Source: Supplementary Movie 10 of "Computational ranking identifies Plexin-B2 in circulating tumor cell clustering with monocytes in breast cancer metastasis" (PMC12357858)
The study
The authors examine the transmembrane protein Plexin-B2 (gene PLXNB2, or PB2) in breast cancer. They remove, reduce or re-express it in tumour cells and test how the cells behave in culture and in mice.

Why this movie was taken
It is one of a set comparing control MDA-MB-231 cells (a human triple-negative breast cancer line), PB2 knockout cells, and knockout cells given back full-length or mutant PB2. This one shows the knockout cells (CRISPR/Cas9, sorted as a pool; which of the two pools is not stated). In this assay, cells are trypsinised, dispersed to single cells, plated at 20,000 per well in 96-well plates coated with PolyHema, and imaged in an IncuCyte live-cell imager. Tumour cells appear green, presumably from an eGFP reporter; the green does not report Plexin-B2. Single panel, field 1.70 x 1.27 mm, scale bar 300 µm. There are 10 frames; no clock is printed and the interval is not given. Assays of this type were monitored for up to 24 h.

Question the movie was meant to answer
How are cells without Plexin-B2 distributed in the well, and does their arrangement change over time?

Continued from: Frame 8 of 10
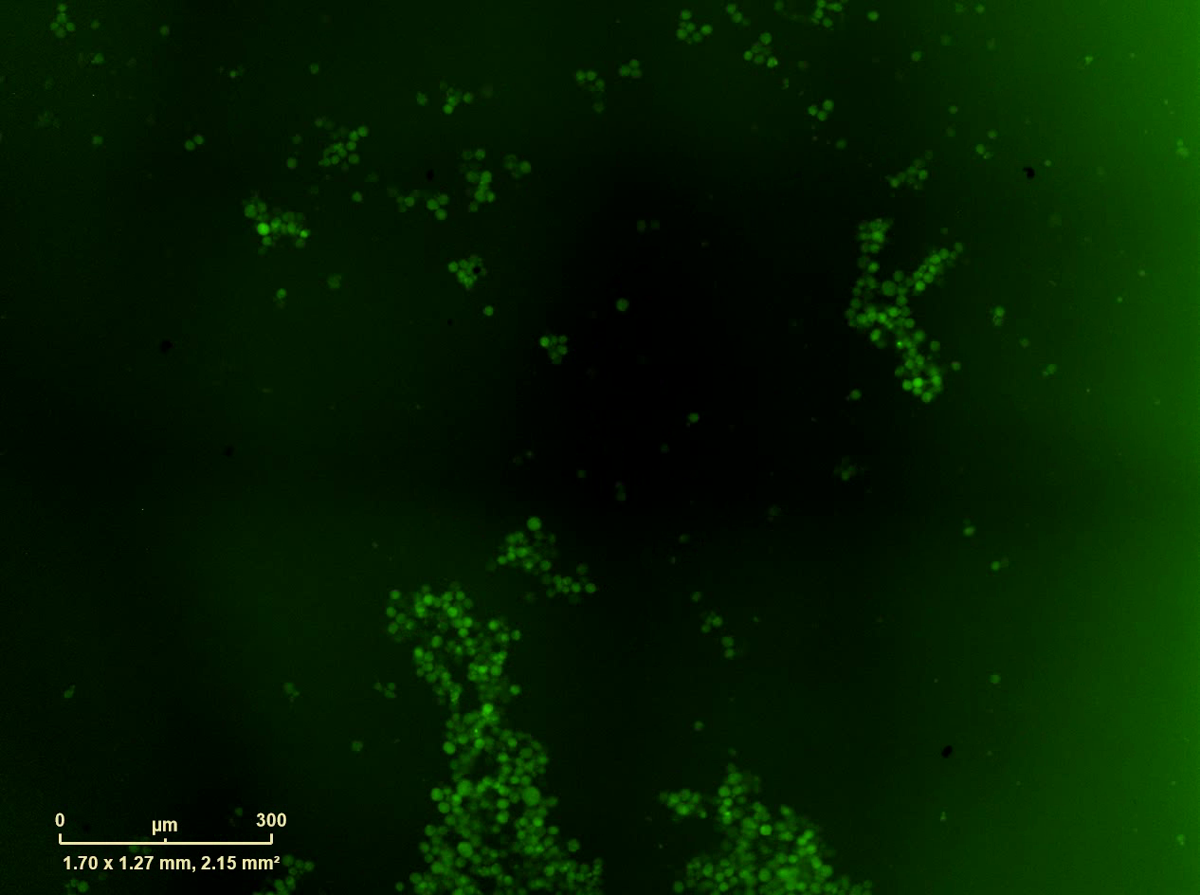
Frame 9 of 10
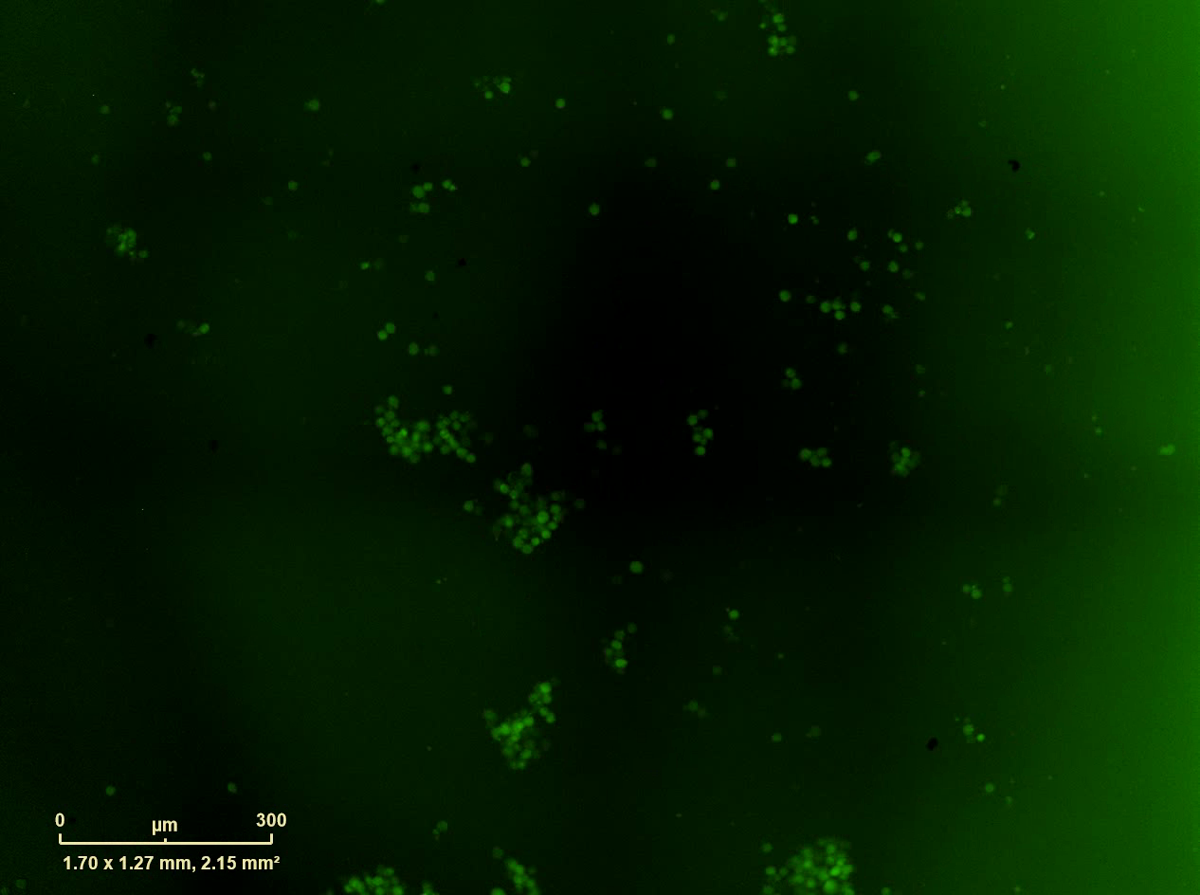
The large knockout assemblies are no longer in view, most likely because they were carried out, so the emptier field does not show that they fell apart. The dark specks shift only about 23 µm, too little to account for this, while the central chain was already crossing the lower edge and moving that way. Travel has become too great between images to match most groups reliably. The K-shaped assembly is gone, and scattered singles and small groups lie near its former place. They are probably newcomers from above, but break-up of a weakly held assembly cannot be excluded.

The groups now present range from pairs to a few dozen cells, and many cells remain single. Gathering without Plexin-B2 is therefore uneven across the well. Cells in the mid-sized groups remain round around open gaps. A dense cluster cut off by the lower edge could be tighter or simply layered, so it is weak evidence for compaction.

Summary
MDA-MB-231 cells cannot anchor to PolyHema, so any cluster depends on cells meeting and then holding on to one another. No clock is printed, so only frame order is available, within an assay of up to 24 h; frame 10 repeats frame 9, leaving nine time points. In frame 1, about 700 rounded knockout cells are scattered almost as chance would place them, roughly half as singles and 8% in groups of five or more. By frames 2-3, loose groups and a crowded band appear. Through frames 4-5, groups moving at different speeds run together into branching assemblies of many tens of cells. By frames 6-7, the central assembly exceeds a hundred cells and forms a chain over 800 µm long, about 69% of detected cells are in groups of five or more, and whole assemblies travel together by about 300 µm. In frames 8-9, the largest ones are probably carried out of view, leaving about 300 detected cells as singles and groups of up to a few dozen.

Shared travel suggests that fluid flow or sliding brings cells together. Weak adhesion probably helps retain them. Some groups draw in modestly (frames 4-5 and 6-7), but most cells remain round and distinguishable, and no group compacts into a sphere. Field shifts, notably before frames 2, 4 and 6, account for part of the changing pattern.

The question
The movie partly answers it. Knockout cells begin scattered (frame 1), gather into loose, patchy groups (frames 3-5), then into large, branching, ragged assemblies, with some singles remaining (frame 7). Their arrangement clearly changes, so loss of Plexin-B2 does not abolish gathering in this culture.

The matched control movie follows a similar course through frame 7: cells in groups of five or more rise from 2% to 76%, also as loose, branching assemblies. The two differ mainly at the end, when the control field keeps a large assembly (67% of cells grouped) and the knockout field does not (30%). That is weak evidence for poorer clustering, because the knockout assemblies were leaving view while the control assembly drifted only about 60 µm between frames 8 and 9, and the fields began with different cell numbers. The emptier field in frame 9 does not show dispersal. The rescue movie starts already clustered and later shows denser, smoother masses, but its timing cannot be matched. Drift, the unknown interval and single fields prevent a reliable clustering rate, and adhesion was never tested directly.

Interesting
1. Assemblies keep open bays, arms and a loop while travelling (frames 6-7), although the loop is no longer obvious by frame 8. Contacts may hold cells without enough cortical tension to round the group. The control's largest assembly is equally ragged, and MDA-MB-231 is known to form loose, irregular spheroids with minimal E- and P-cadherin [PMC13116449], so this shape may belong to the cell line rather than to loss of Plexin-B2. Confidence is moderate for the shape and low for the cause. Compare circularity in time-matched control and rescue wells, image actin and phospho-myosin, and apply gentle shear.

2. Separate groups move in similar directions over differing distances, and merge where these differences bring them together (frames 3-7). Collision supply may therefore limit clustering as much as adhesion. I am fairly confident in the shared drift, less so in its source. Add inert beads, track the whole well at short intervals, and compare still with controlled-flow wells.

3. A few unusually large, bright cells, roughly 25 µm across, sit in or beside groups (frames 3 and 5), and one stays inside the large aggregate as it travels (frames 6-7). They could be polyploid cells, unresolved doublets or high reporter expressers, and could be chance neighbours rather than cluster seeds. The control field has such cells too, so they are not peculiar to the knockout. Confidence is low. Stain DNA and membranes, then test whether groups form around them more often than expected.

